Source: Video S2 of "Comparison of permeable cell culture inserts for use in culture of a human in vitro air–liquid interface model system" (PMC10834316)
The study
The authors compare two brands of 12 mm permeable culture insert (Corning Transwell and CELLTREAT, polyester membranes with 0.4 µm pores) for growing primary human nasal epithelial cells, looking at insert dimensions, cell attachment, barrier function, cilia and gene expression.

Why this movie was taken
It is one of two representative time-lapses, one per brand, of cells newly seeded on an insert. The text does not say which video shows which brand; Video S2 may be CELLTREAT, the second brand in the matching figure, but this is unsure. Cells from one healthy male donor were seeded at 330,000 per insert on a membrane coated with human type IV collagen and kept submerged at 37°C, 5% CO2. Single panel, transmitted light, 10× air objective, greyscale, no fluorescent marker. Images were taken every 30 min for 10 h, starting 1 h after seeding (21 frames). No clock or scale bar is visible in the frames supplied.

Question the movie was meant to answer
Do the seeded cells attach to the insert membrane, and if so, over what time and with what changes in appearance?

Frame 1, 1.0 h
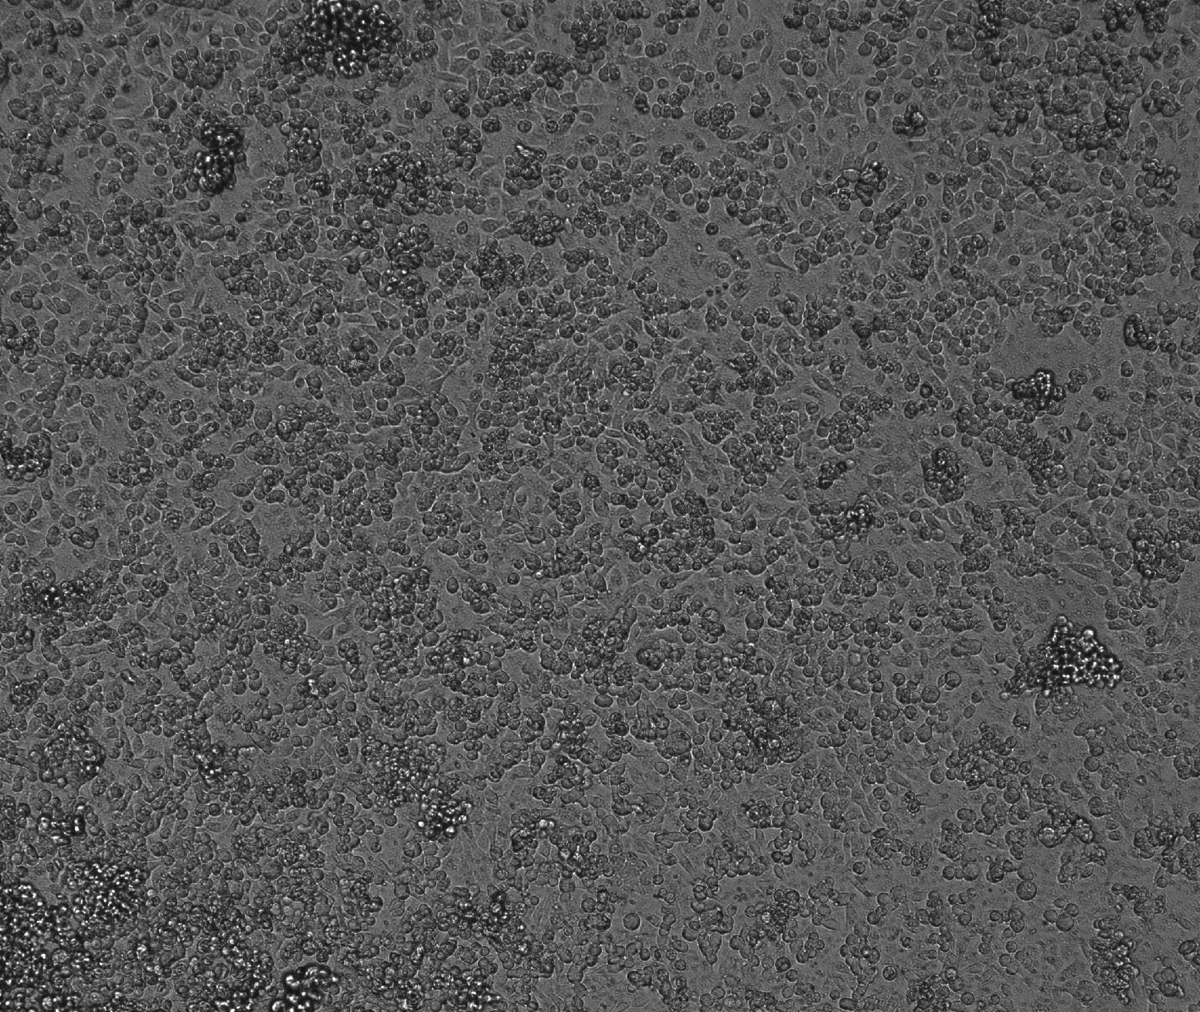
Human nasal epithelial cells, newly dissociated and seeded, are rebuilding their attachment to a substrate. The porous membrane stands in for the airway's basement membrane, and its type IV collagen coat offers a natural ligand. From other work, expanded airway cultures are mostly basal-like progenitors. Their collagen-binding integrins, such as α1β1 and α2β1, cluster into adhesions and link to actin, and Rac-driven protrusions then flatten the cell. Neighbours later join through cadherins and tight junctions into a sealed sheet, which differentiates into ciliated and secretory cells once exposed to air. This movie probes only the first step: whether cells attach, and how fast.

At 1 h the population is mixed. Most cells are still round, thick and strongly refracting, singly or in small groups, as expected when cortical tension outweighs adhesion. Between them, other cells are already thin, faintly outlined and spindle-shaped or angular, so attachment and spreading probably began before filming. Some cells sit in dense, piled clumps, where upper cells probably cannot reach collagen; these may be incompletely dissociated or reaggregated cells, and some may be dead. Bare membrane remains between groups, so no continuous sheet exists yet. A single frame cannot show which round cells are weakly attached and which merely rest there.

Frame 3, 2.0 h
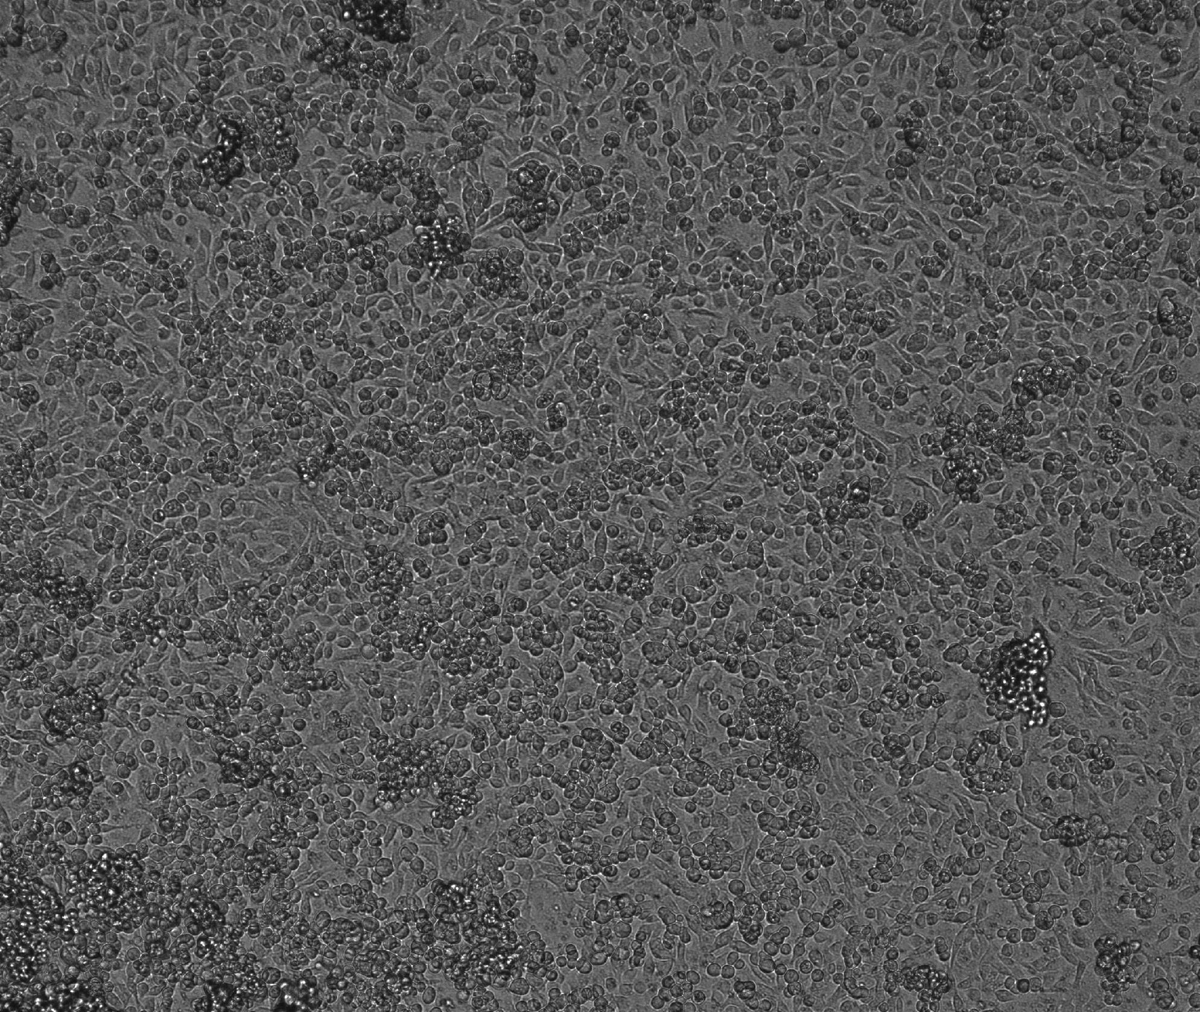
Attachment is now passing into active spreading, as many cells put their contractile actin to work pulling outward against collagen rather than holding a sphere. Between the clumps, more cells have become thin, angular or spindle-shaped, some with tapered ends, and they occupy much of the membrane that looked open at 1 h. The change is already clear by 1.5 h and continues to 2 h, so the cells are probably using adhesion machinery they already hold, with little need for new synthesis. Very flat cells have little contrast, so some "bare" membrane may already have been covered.

Elongated cells line up locally, notably beside the large clump and in a curved patch of very flat cells, which suggests polarised crawling and mutual guidance. Many cells remain round, so spreading is not synchronous. Several clumps shift or change outline, and the large one reshapes without dispersing. This suggests loose anchorage, with currents or pulling by the cells beneath as possible causes. No sealed epithelial sheet is evident yet.

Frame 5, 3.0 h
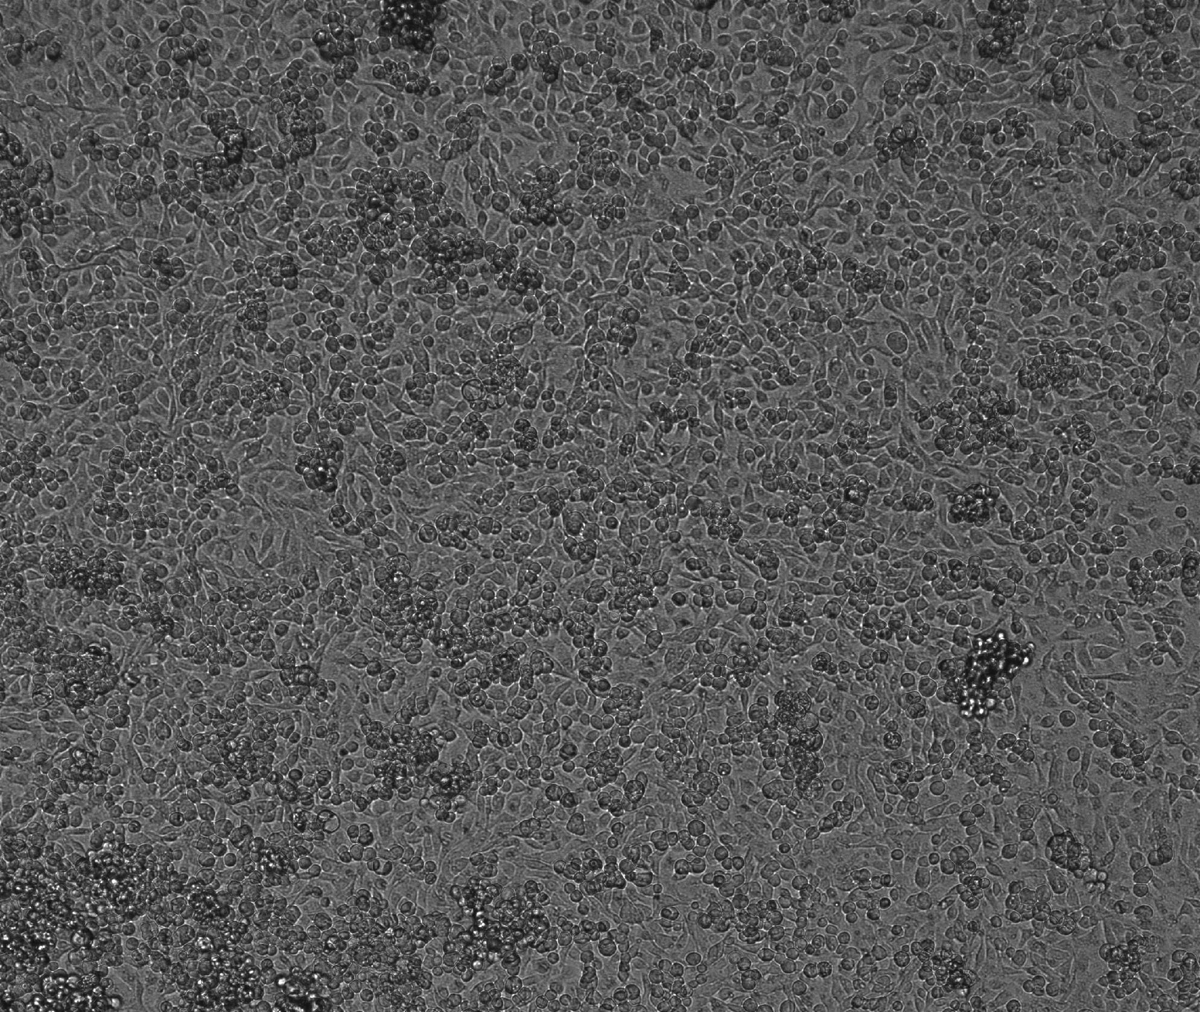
Spreading continues, and the population is sorting into a thin, attached layer and unspread cells gathered into clusters. Between clusters, angular and spindle-shaped cells fill more of the membrane, and some draw out long, thin processes. The very flat patch noted earlier stays flat while its cells change orientation between frames, so these cells hold collagen yet keep moving, which requires adhesions to form and release.

Many round cells remain, but they are not fixed in place. Small loose groups tighten into compact clumps, while another clump loosens and merges with neighbouring round cells. The large clump turns and shifts as others move in different directions, so stage drift or one uniform current cannot explain it all. Probably crawling cells beneath carry these poorly anchored cells, and early cadherin contacts hold them together; local fluid movement could contribute. With collagen contact increasingly occupied by spread neighbours, late cells may find it harder to attach. Gaps remain, and contrast alone cannot show whether junctions have formed.

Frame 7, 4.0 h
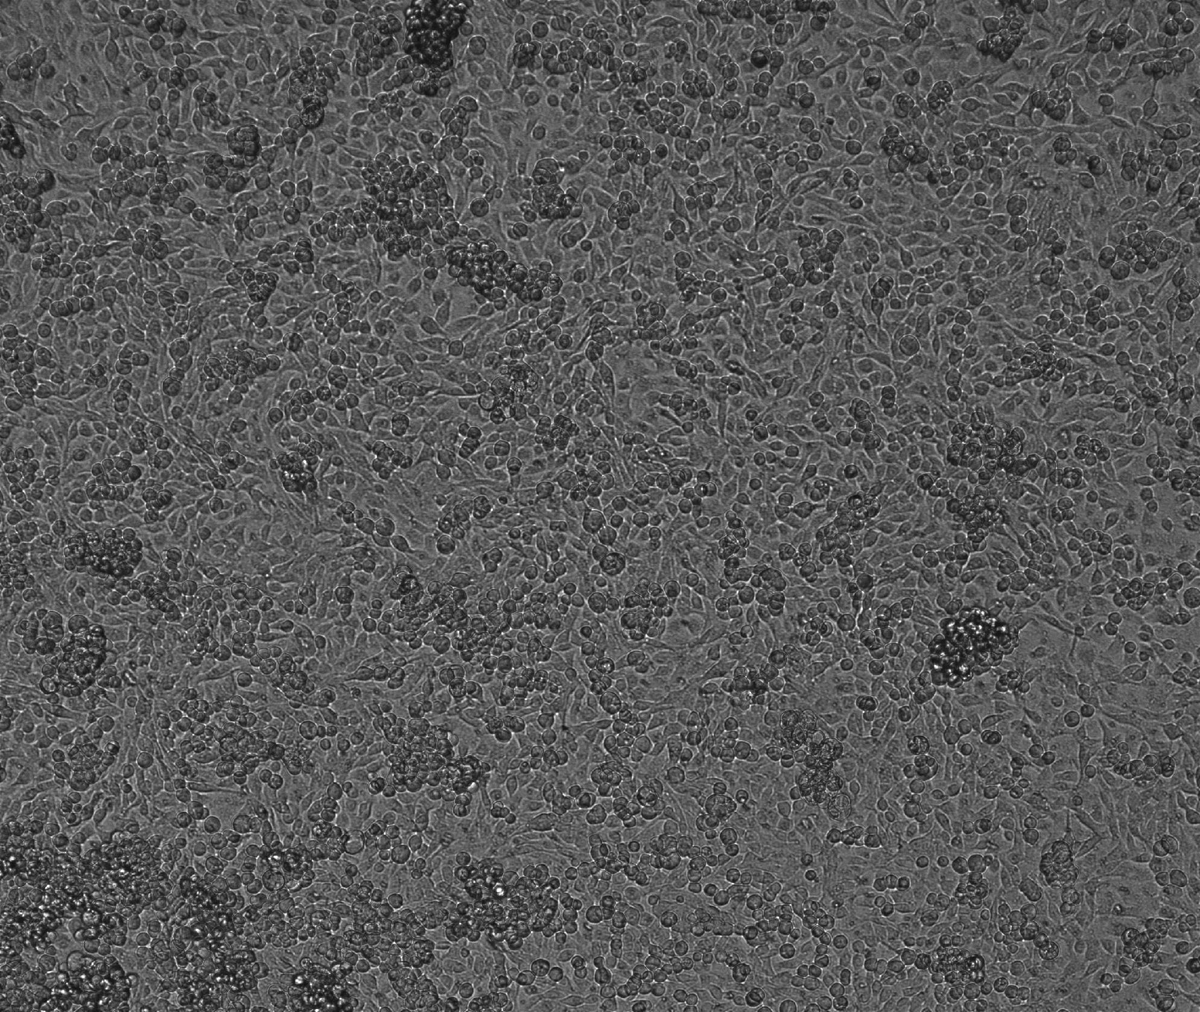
The cells are now expressing two competing adhesions more clearly: those gripping collagen lengthen and crawl, while unspread cells hold increasingly to each other. Around the flat patch, spindle-shaped cells have lined up into longer, curving streams, clearest by 4 h. Contact guidance between crowded, polarised neighbours probably aligns them.

Several clusters have drawn in their ragged edges and become rounder and more compact, including the large clump. Cadherin contacts plus cortical actomyosin tension would do this by minimising exposed surface, as in other cell aggregates. Such compaction suggests that many clumped cells are alive, although individual dead cells cannot be excluded. The clumps keep moving in different directions, consistent with traction from crawling cells beneath.

As round cells gather, they uncover spread cells and thinly covered areas beside the clumps. Some of the apparent gain in spreading may therefore be unmasking rather than new attachment. Many cells remain round, and a continuous sheet is still not evident.

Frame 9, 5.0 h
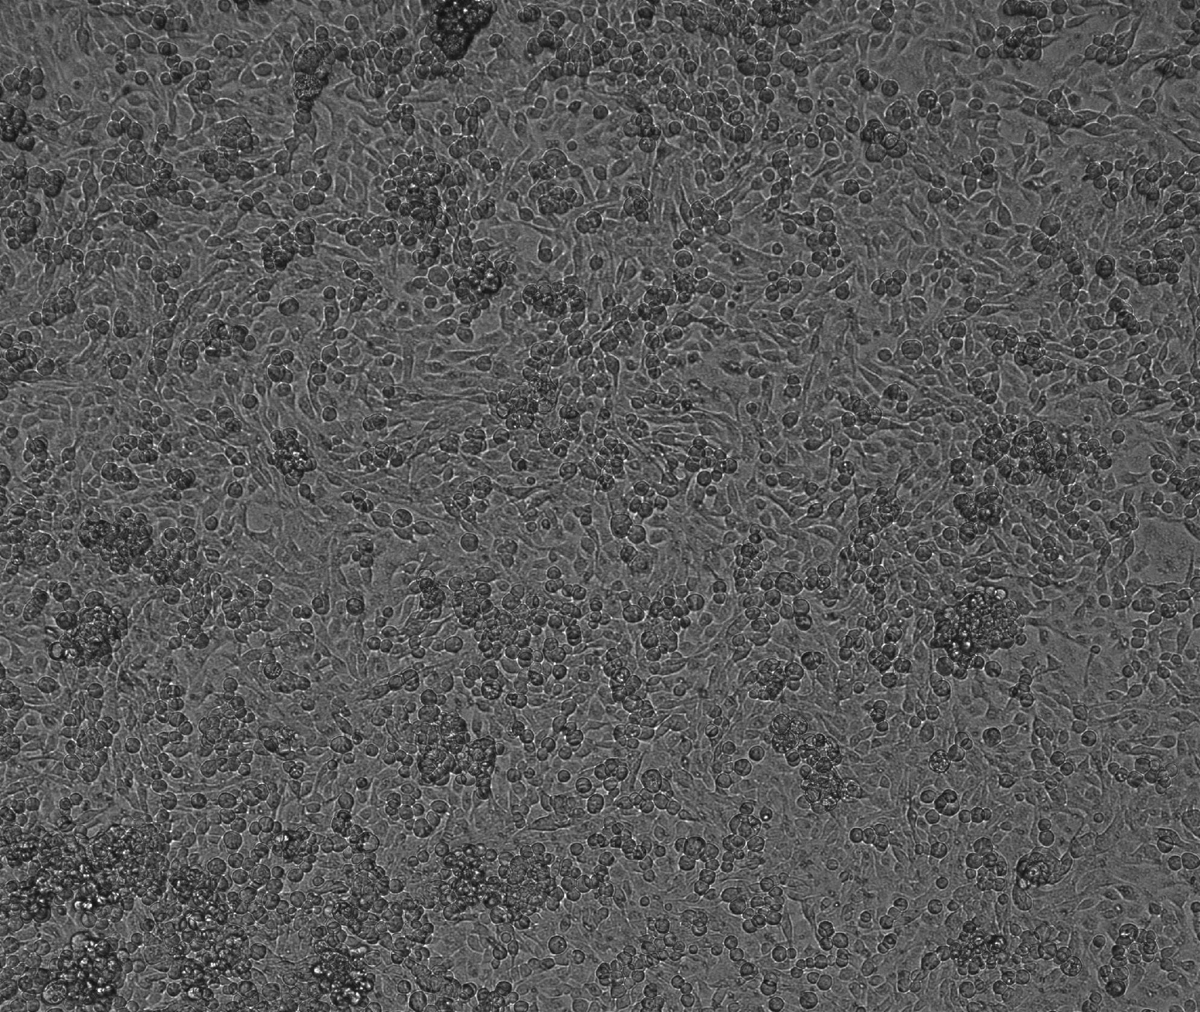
The attached cells are now moving more as a collective, while several clumps that had tightened are loosening. Spindle-shaped cells form longer, near-parallel streams through the middle of the field, with others curving around the flat patch. Crowded, polarised cells probably align by steering along one another, so order spreads without any sealed junctions.

The elongated clump splits by 4.5 h, and its parts are farther apart by 5 h. The large clump becomes broader, less compact and less strongly refracting, and parts of the dense mass also look thinner. Probably traction from crawling cells pulls clumps apart, and some lower cells may gain collagen and flatten; a focus change could account for part of the lost contrast. Contacts within clumps therefore still break and rearrange.

Smooth areas with curved edges appear in the flat patch and elsewhere, either broad lamellae or membrane exposed by streaming cells. Many cells stay round.

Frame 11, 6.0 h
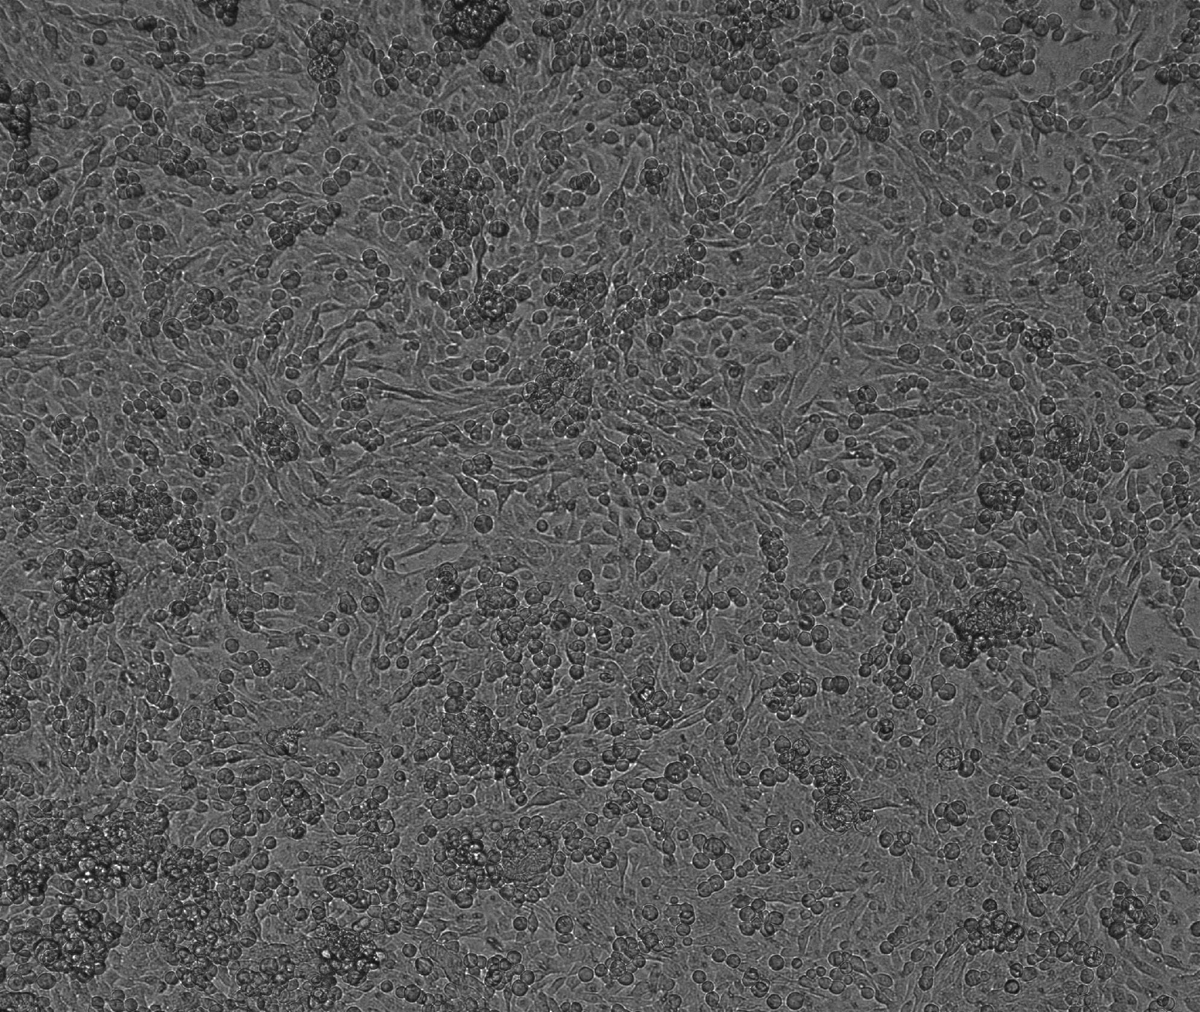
The attached cells are now beginning to migrate together, as well as to align. Where they can be followed, they shift about two thirds of a round-cell diameter per half hour, mostly away from the dense mass toward the upper right, while the membrane stays still. Cells therefore carry the layer along, probably by sustained traction on collagen and mutual alignment. Through the middle of the field, spindle-shaped cells become longer and bundle side by side.

This movement opens and closes small gaps. Near the flat patch, a smooth, curved area enlarges by 5.5 h and is largely occupied by thin cells at 6 h, while a sharper-edged opening grows nearby between elongated cells. This favours transiently exposed membrane over broad lamellae for at least some smooth areas, though very thin lamellae cannot be excluded.

Clumps behave differently. One beside the flat patch rounds up and moves, whereas part of the large clump becomes low and finely textured beside a still thick, dark portion. Probably some lower cells are spreading or settling into the layer, although tighter packing could also blur their borders. Many round cells persist, often in short chains over spread neighbours.

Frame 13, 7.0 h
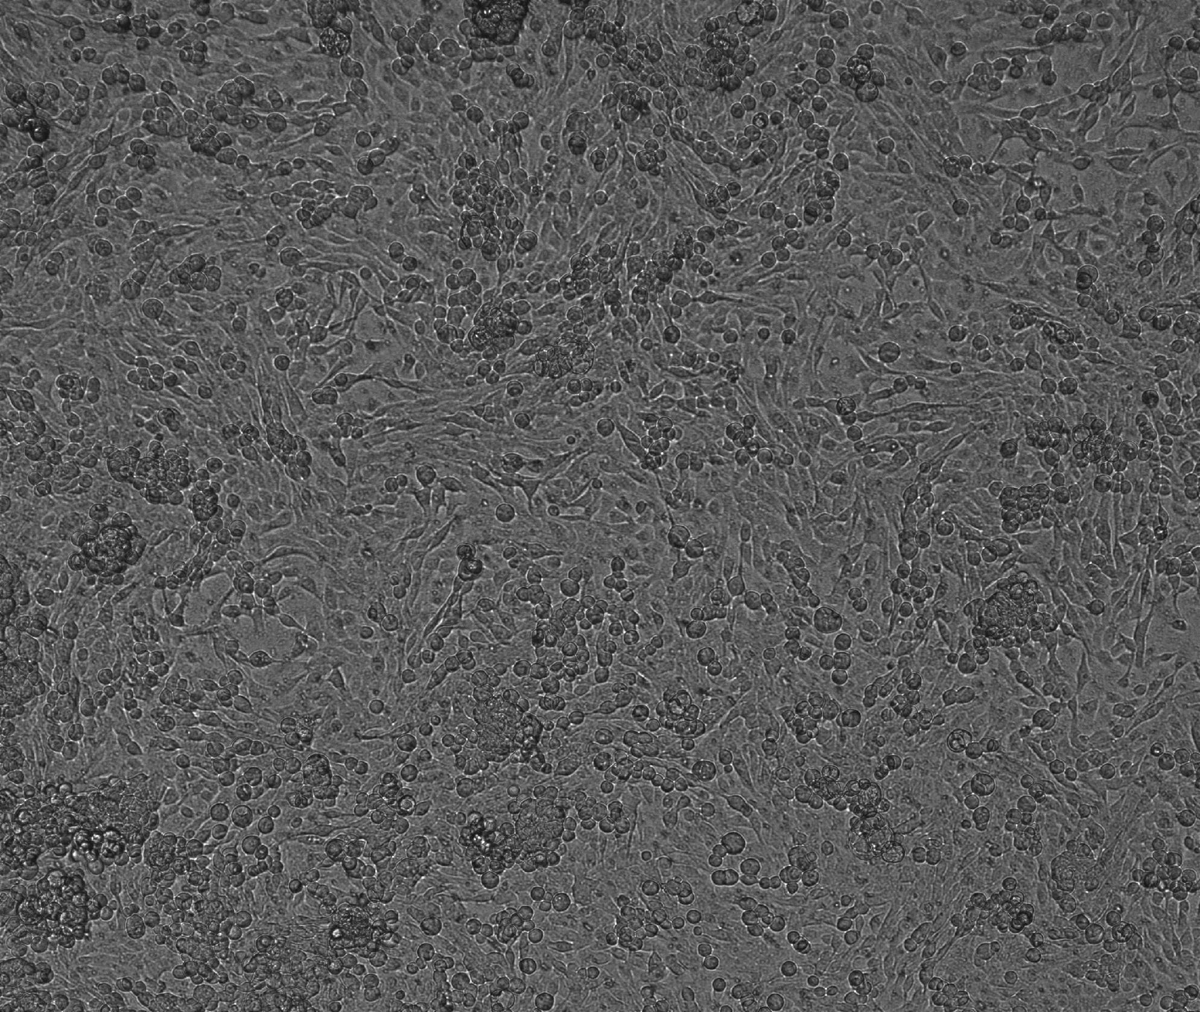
The attached layer is now under enough tension to pull open in several places, while neighbouring cells stay linked across the gaps. Beside the flat patch, a small smooth area at 6 h widens by 6.5 h, and by 7 h it has curved, concave edges and is crossed by a string of stretched cells. Near the upper right corner, sparse cells likewise become a looser network joined by long processes. Such edges suggest actomyosin pulling between anchored points, with the strands probably held by early cadherin contacts or by retracting tails. Meanwhile the sharp-edged opening from 6 h has closed, so coverage is being redistributed, not simply gained.

The shared drift speeds up to about 0.8 of a cell diameter per half hour and becomes better aligned, but differs between regions. Such uneven migration would stretch the links between cells. The central streams stay aligned and dense.

Clump flattening continues: a partly low clump on the right loses most of its thick, dark edge, and part of the dense mass becomes finely textured, although focus may contribute. Many round cells persist, so attachment is still incomplete and no stable sheet is evident.

